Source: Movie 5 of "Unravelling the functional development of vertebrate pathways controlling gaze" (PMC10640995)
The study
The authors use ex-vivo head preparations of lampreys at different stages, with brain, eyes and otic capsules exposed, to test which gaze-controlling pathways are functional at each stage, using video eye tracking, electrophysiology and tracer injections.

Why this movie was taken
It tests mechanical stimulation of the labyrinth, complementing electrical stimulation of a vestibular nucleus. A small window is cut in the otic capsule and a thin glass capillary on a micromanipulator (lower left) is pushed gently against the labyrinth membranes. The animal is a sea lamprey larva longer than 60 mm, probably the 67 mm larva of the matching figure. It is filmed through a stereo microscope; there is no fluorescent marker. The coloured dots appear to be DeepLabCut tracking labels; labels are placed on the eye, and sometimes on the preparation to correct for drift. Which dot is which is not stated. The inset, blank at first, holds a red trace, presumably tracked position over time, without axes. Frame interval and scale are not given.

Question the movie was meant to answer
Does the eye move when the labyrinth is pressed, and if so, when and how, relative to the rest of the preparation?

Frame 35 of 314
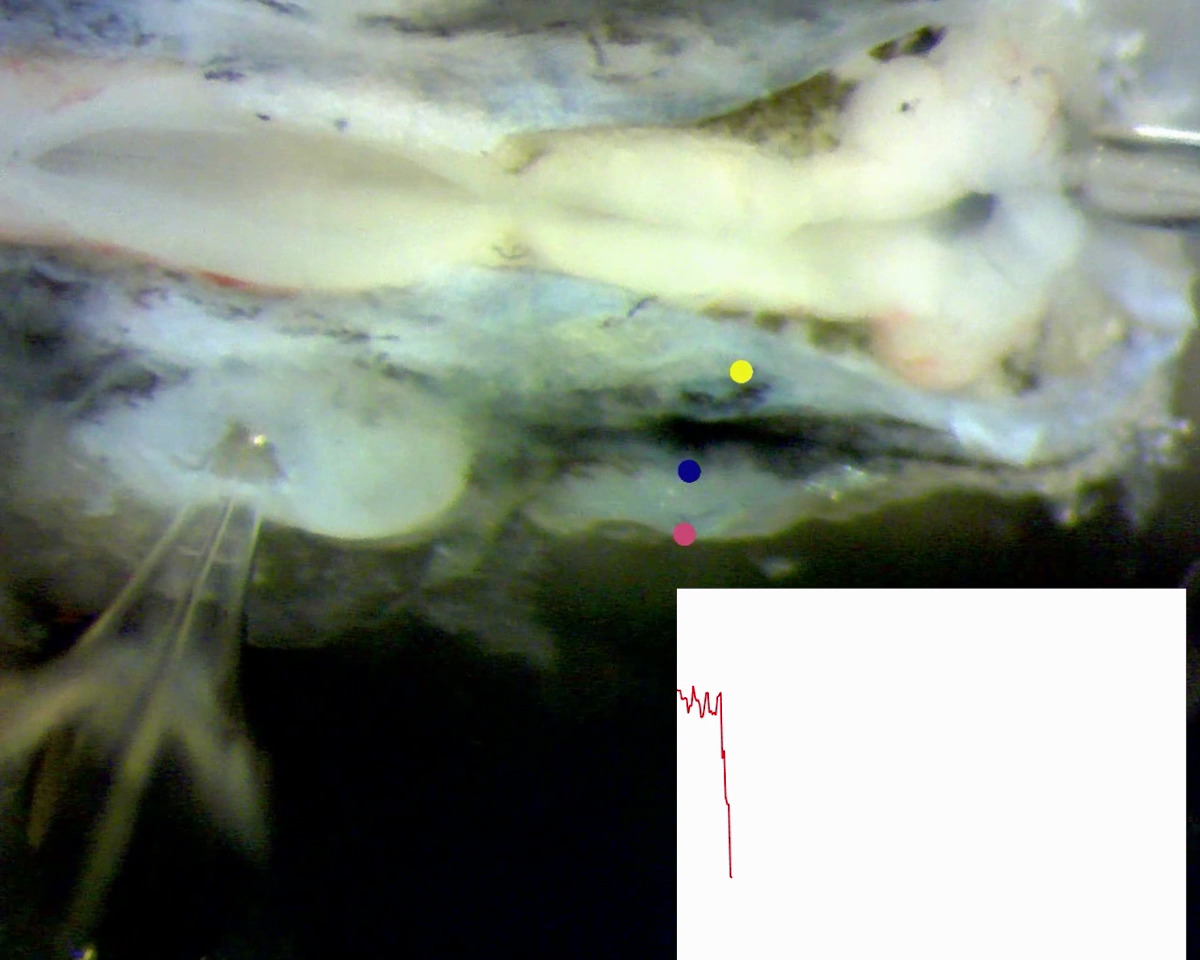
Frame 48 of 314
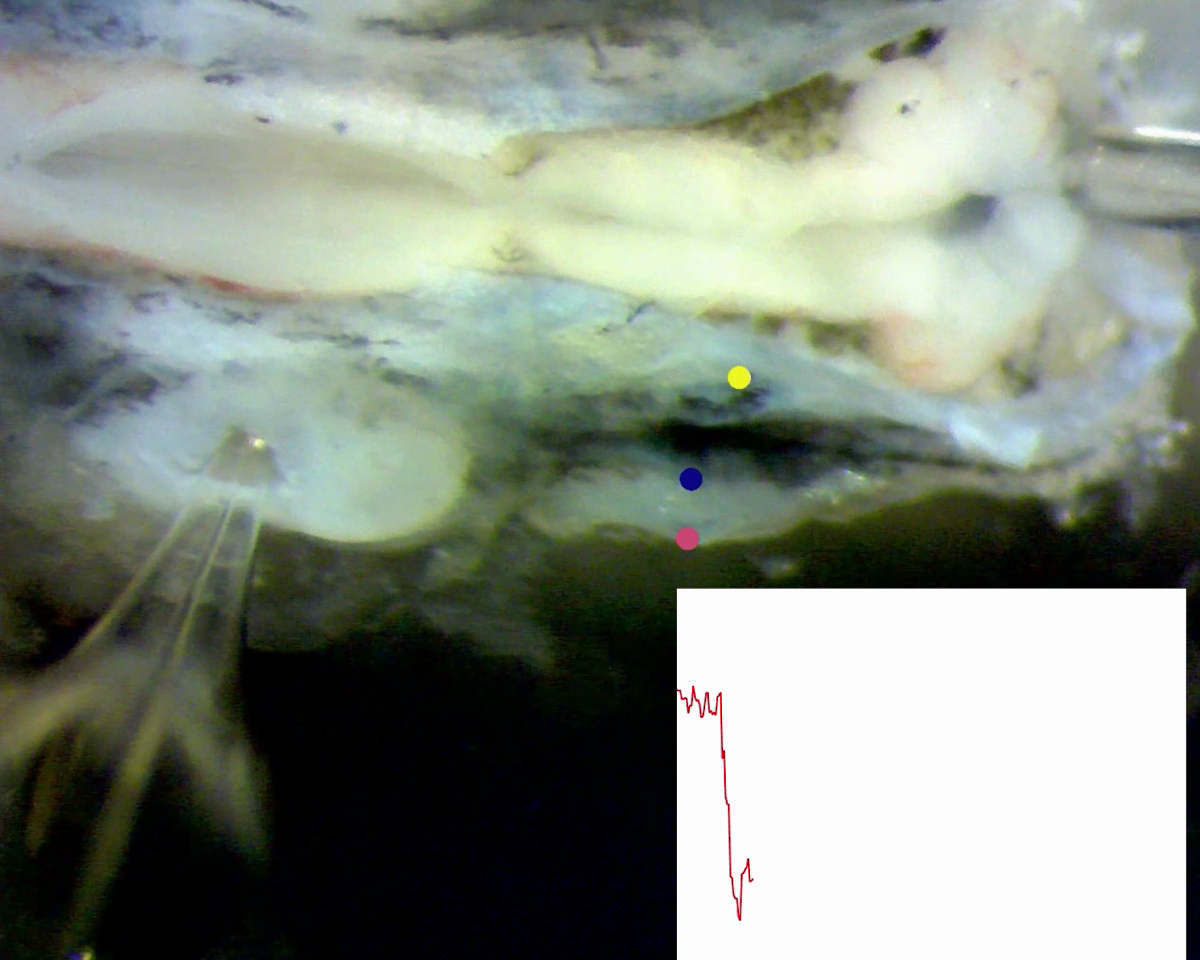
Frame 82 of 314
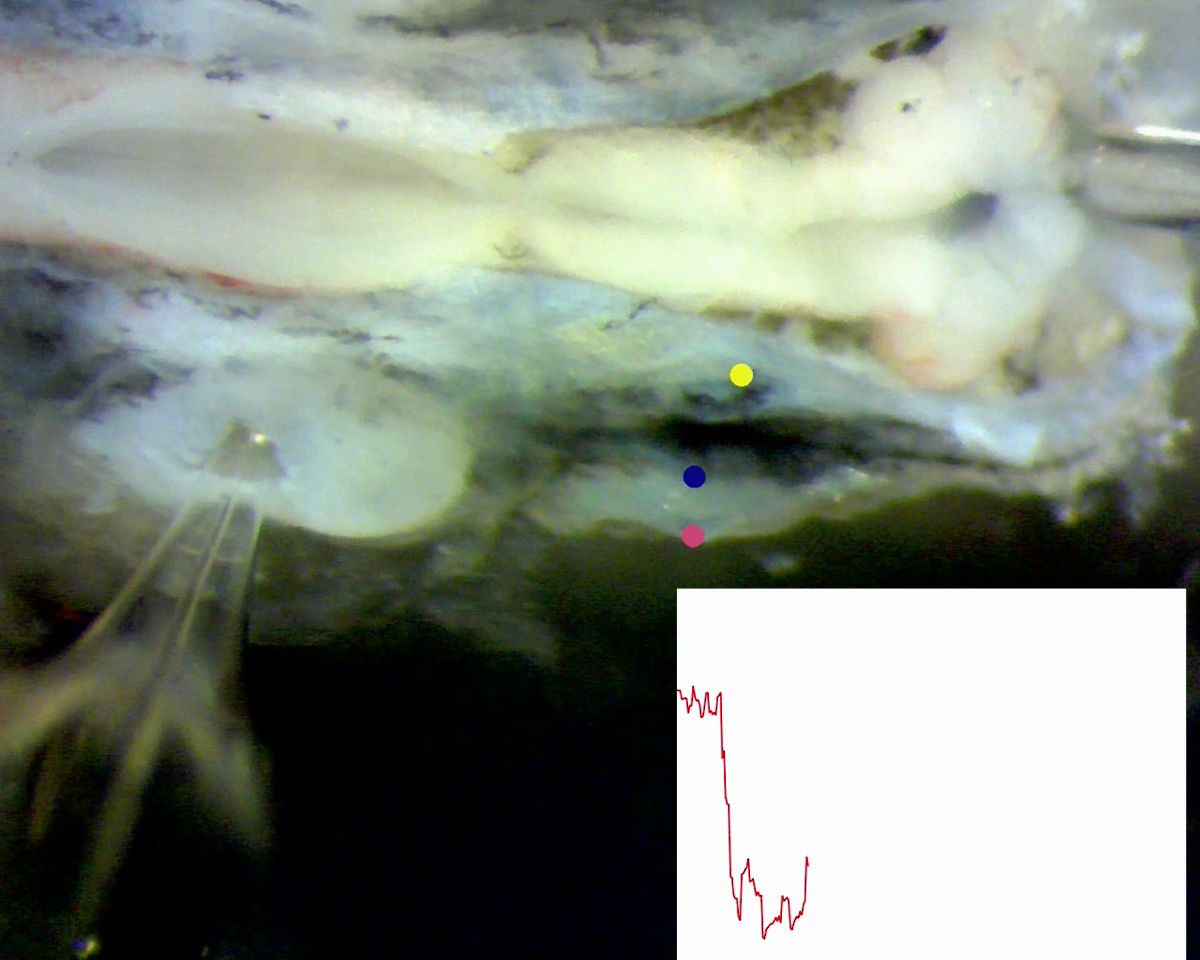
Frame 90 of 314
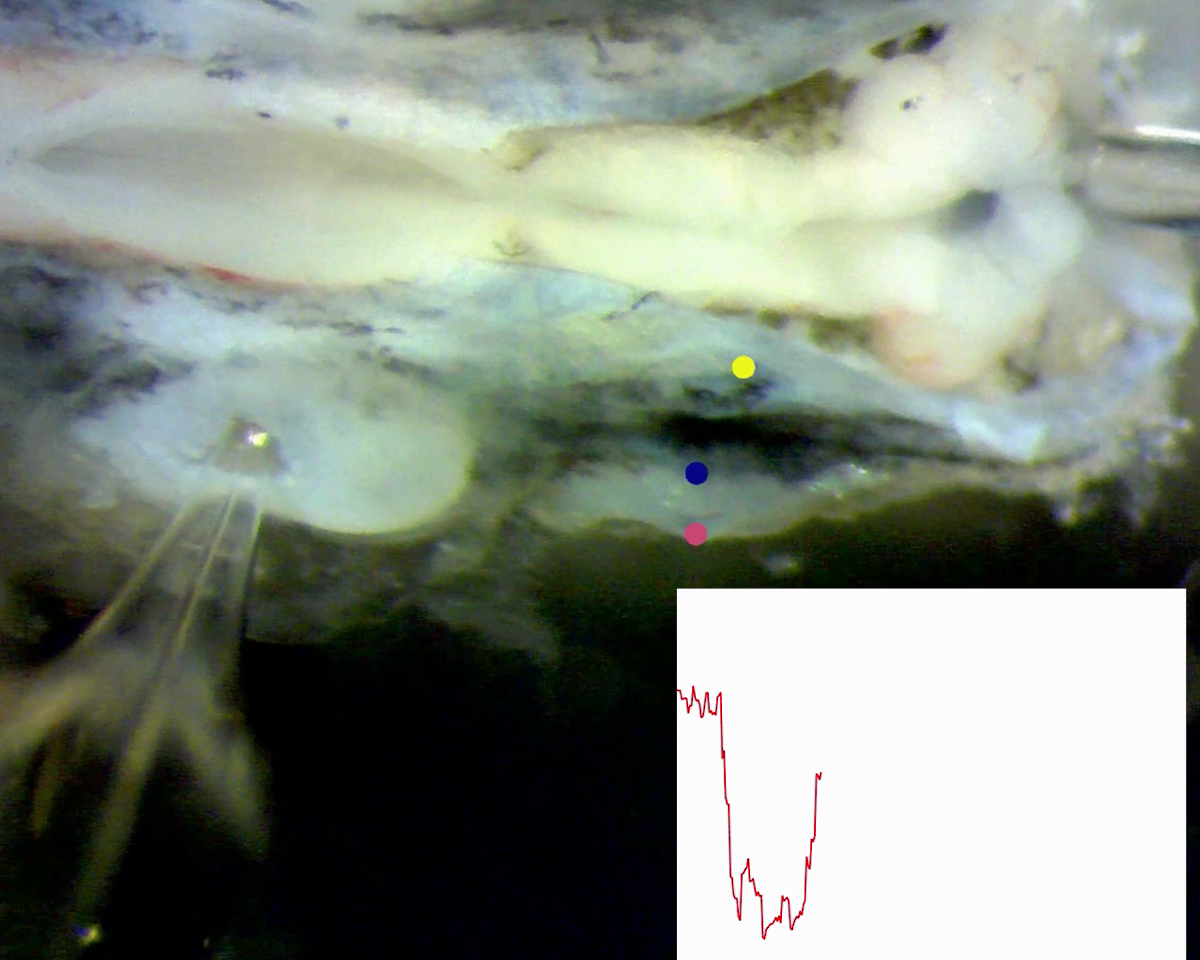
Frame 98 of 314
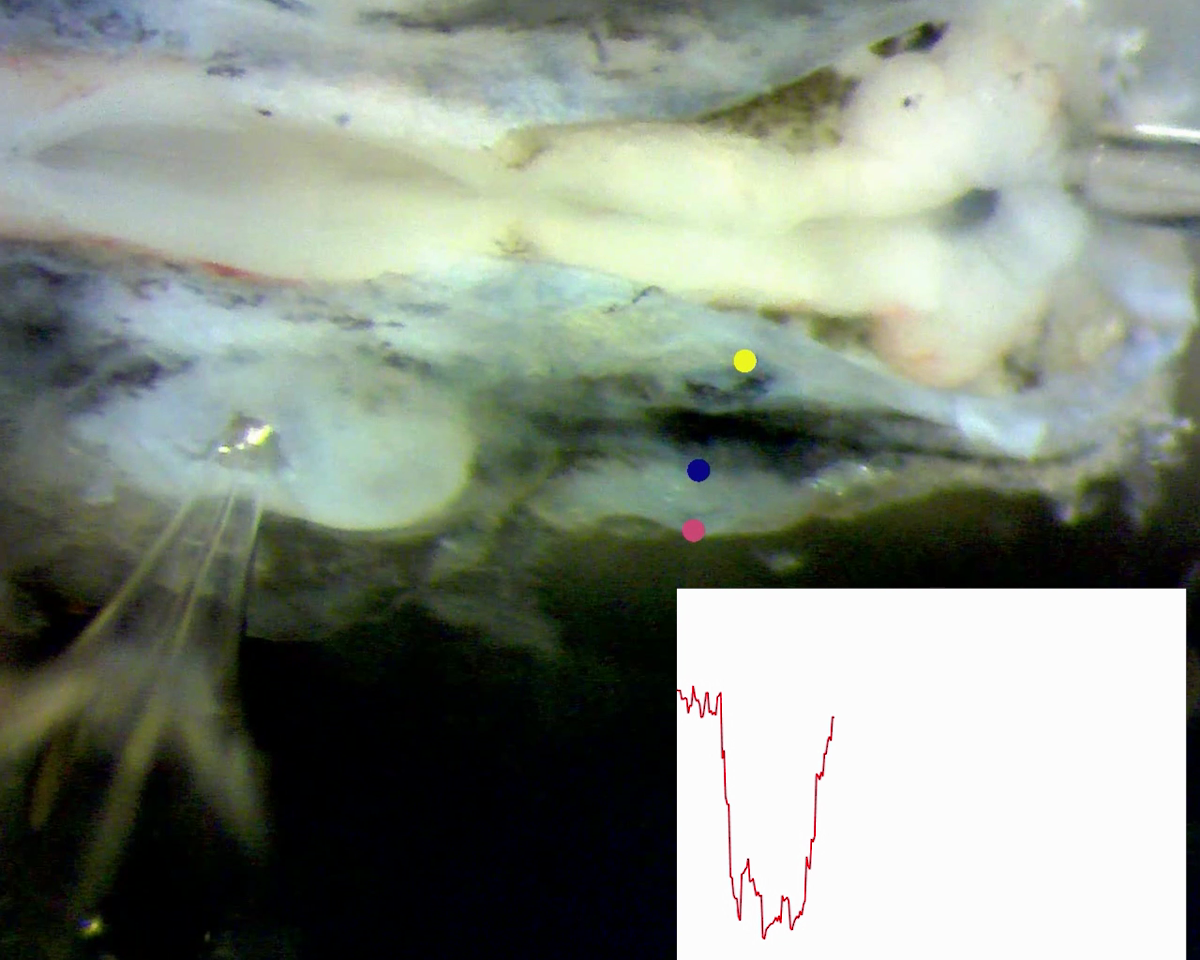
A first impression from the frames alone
The drift reference moves more than the eye, so most of the apparent eye movement is tissue moving past a nearly stationary eye. Seen: during the first excursion the label on tissue nearer the brain moves clearly outward, while the inner eye label ends up displaced about as far as the brain. The gap between them narrows, then reopens mainly because the tissue returns. The tissue label also rides farther out than the pigment beside it. The trace behaves like eye labels minus tissue label, so its deep trough largely reports the reference. Inference: either the eye is actively held against displaced surroundings, as a vestibulo-ocular reflex should do, or a loosely attached eye is simply not dragged along. This bears directly on the movie's question, because a trace corrected with this reference could look like a reflex in either case.

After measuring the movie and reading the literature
Eye twitches briefly; moving reference prolongs the trace
In one push on the inner ear of a larval lamprey preparation, the front part of the eye jerks inward for about 15 frames, but the long dip in the movie's red trace comes mostly from the drift-correction dot riding outward on dragged tissue.

What could not be tested comes first: this is one animal with two excursions, no other movie shows pressing, and there is no nerve cut, muscle block, push marker or rigid skull point. Cause is therefore inference.

The question was whether the eye moves when the labyrinth is pressed. The first reader's observation holds. The red trace is the mean of the two eye dots minus the yellow tissue dot (r=0.994). During the first excursion the preparation is dragged outward unevenly: about 2.5 px at the front fixture, 7-8 in the brain, 14 in pigment beside the yellow dot, 18.7 for the dot. I re-referenced the eye dots to twelve dot-free landmarks. None of 12 reproduces the plateau of -10.6 px. The 9 outside the dragged side wall give -0.5 to +5.9 px, and a rigid fit gives +1.5. Judged against the brain, the reference dominates both of 2 excursions.

Two measurements count against a pure artefact. Against the pigment beside the yellow dot, -5.6 px, about half the trace, survives with the same time course; against the ear edge, a fifth. If the orbit travels with that pigment, the eye is displaced in its orbit, actively or by passive lag. Also, the yellow dot may track real shear, not slip: a patch up-left of it moves 18.9 px.

"Nearly stationary eye" is incomplete. For 27 frames the eye rides with its surroundings; at frames 28-38 it reverses while brain, pigment and ear continue outward. A patch at its medial border brightens from 64 to 97 grey levels and falls back by frame 46, never above 69.3 otherwise, visible in crops and kymographs. This happens in 1 of 2 excursions and in the front half of the eye; eye body and left edge barely take part. A loose eye should lag, not reverse. But the event coincides with a capsule lurch, and the outer edge stays partly displaced and steps inward again at frames 80-86 without brightening. I put muscle drive at about 55% and mechanical squeeze at about 40%.

In Movies 3 and 4 the reference barely moves on the response axis while eyes do, so this is not a general fault of the tracking.

The paper reports eye movement and describes subtraction; Figure 2C plots the dip, and in 2B the pigment shifts with the eye. Nearest opened work is the source itself and lamprey VOR with muscle recording (PMC9365791). Larval VOR is not refuted: the paper's AON data and bilateral 161 mm recording stand apart. What weakens is the amplitude and duration read from this one trace.

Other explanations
Loosely attached eye not dragged along: likely for much of the plateau and second dip, where gap follows displacement roughly as one curve; fails for the reversal. About 20% as a full account.
Sustained active holding (VOR throughout): not shown; eye dots sit at +1.5 px against the rigid fit in the plateau. Not excluded: pigment-referenced gap of -5.6 px and outer-edge offset of -2.3 px persist. About 15%.
Mechanical squeeze, snap or tilt from the capsule lurch: fits timing of the twitch, its locality and the end of the lurch; weakened by release of the brightening while capsule and pigment stay displaced. About 40% for the twitch.
Focus, illumination, codec: five control patches stay within about 5 grey levels of baseline up to frame 195; one near-identical frame pair. Under 5%.
DeepLabCut label jitter: excluded for the twitch by dot-free edge, landmark and brightness; for the yellow dot slip versus shear is unresolved.

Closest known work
Nearest opened: PMC10640995 (source). Same movie and subtraction; reports an eye movement. Left as new: that this trace's plateau depends on the reference, and that a short local eye movement sits at its onset.
PMC9365791 (opened by passages): lamprey VOR with eye labels referred to a head or body label, backed by dorsal rectus EMG; differs in whole-animal or platform rotation rather than poking the capsule. 
PMC2941499, PMC6113563 (zebrafish larval VOR), PMC7718200 (Xenopus VIII nerve section): search results only, not opened. Search on reference-motion artefacts returned no ex-vivo case; none opened.

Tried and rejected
Trace as one eye label or as x motion: poorer fits. Static gap-versus-displacement as a full account: fails at onset. Camera shift alone: displacement is graded. My earlier reading that about 5 px of yellow motion is label slip: withdrawn, an adjacent patch moves as far. My earlier reading that the eye fully rejoins the brain: narrowed to the eye dots and eye body; the outer edge does not. Capillary base: tracking failed (NCC 0.44). Push timing from the capillary: shaft moves with the capsule. Optical-flow size on the eye: contaminated by brightness change.

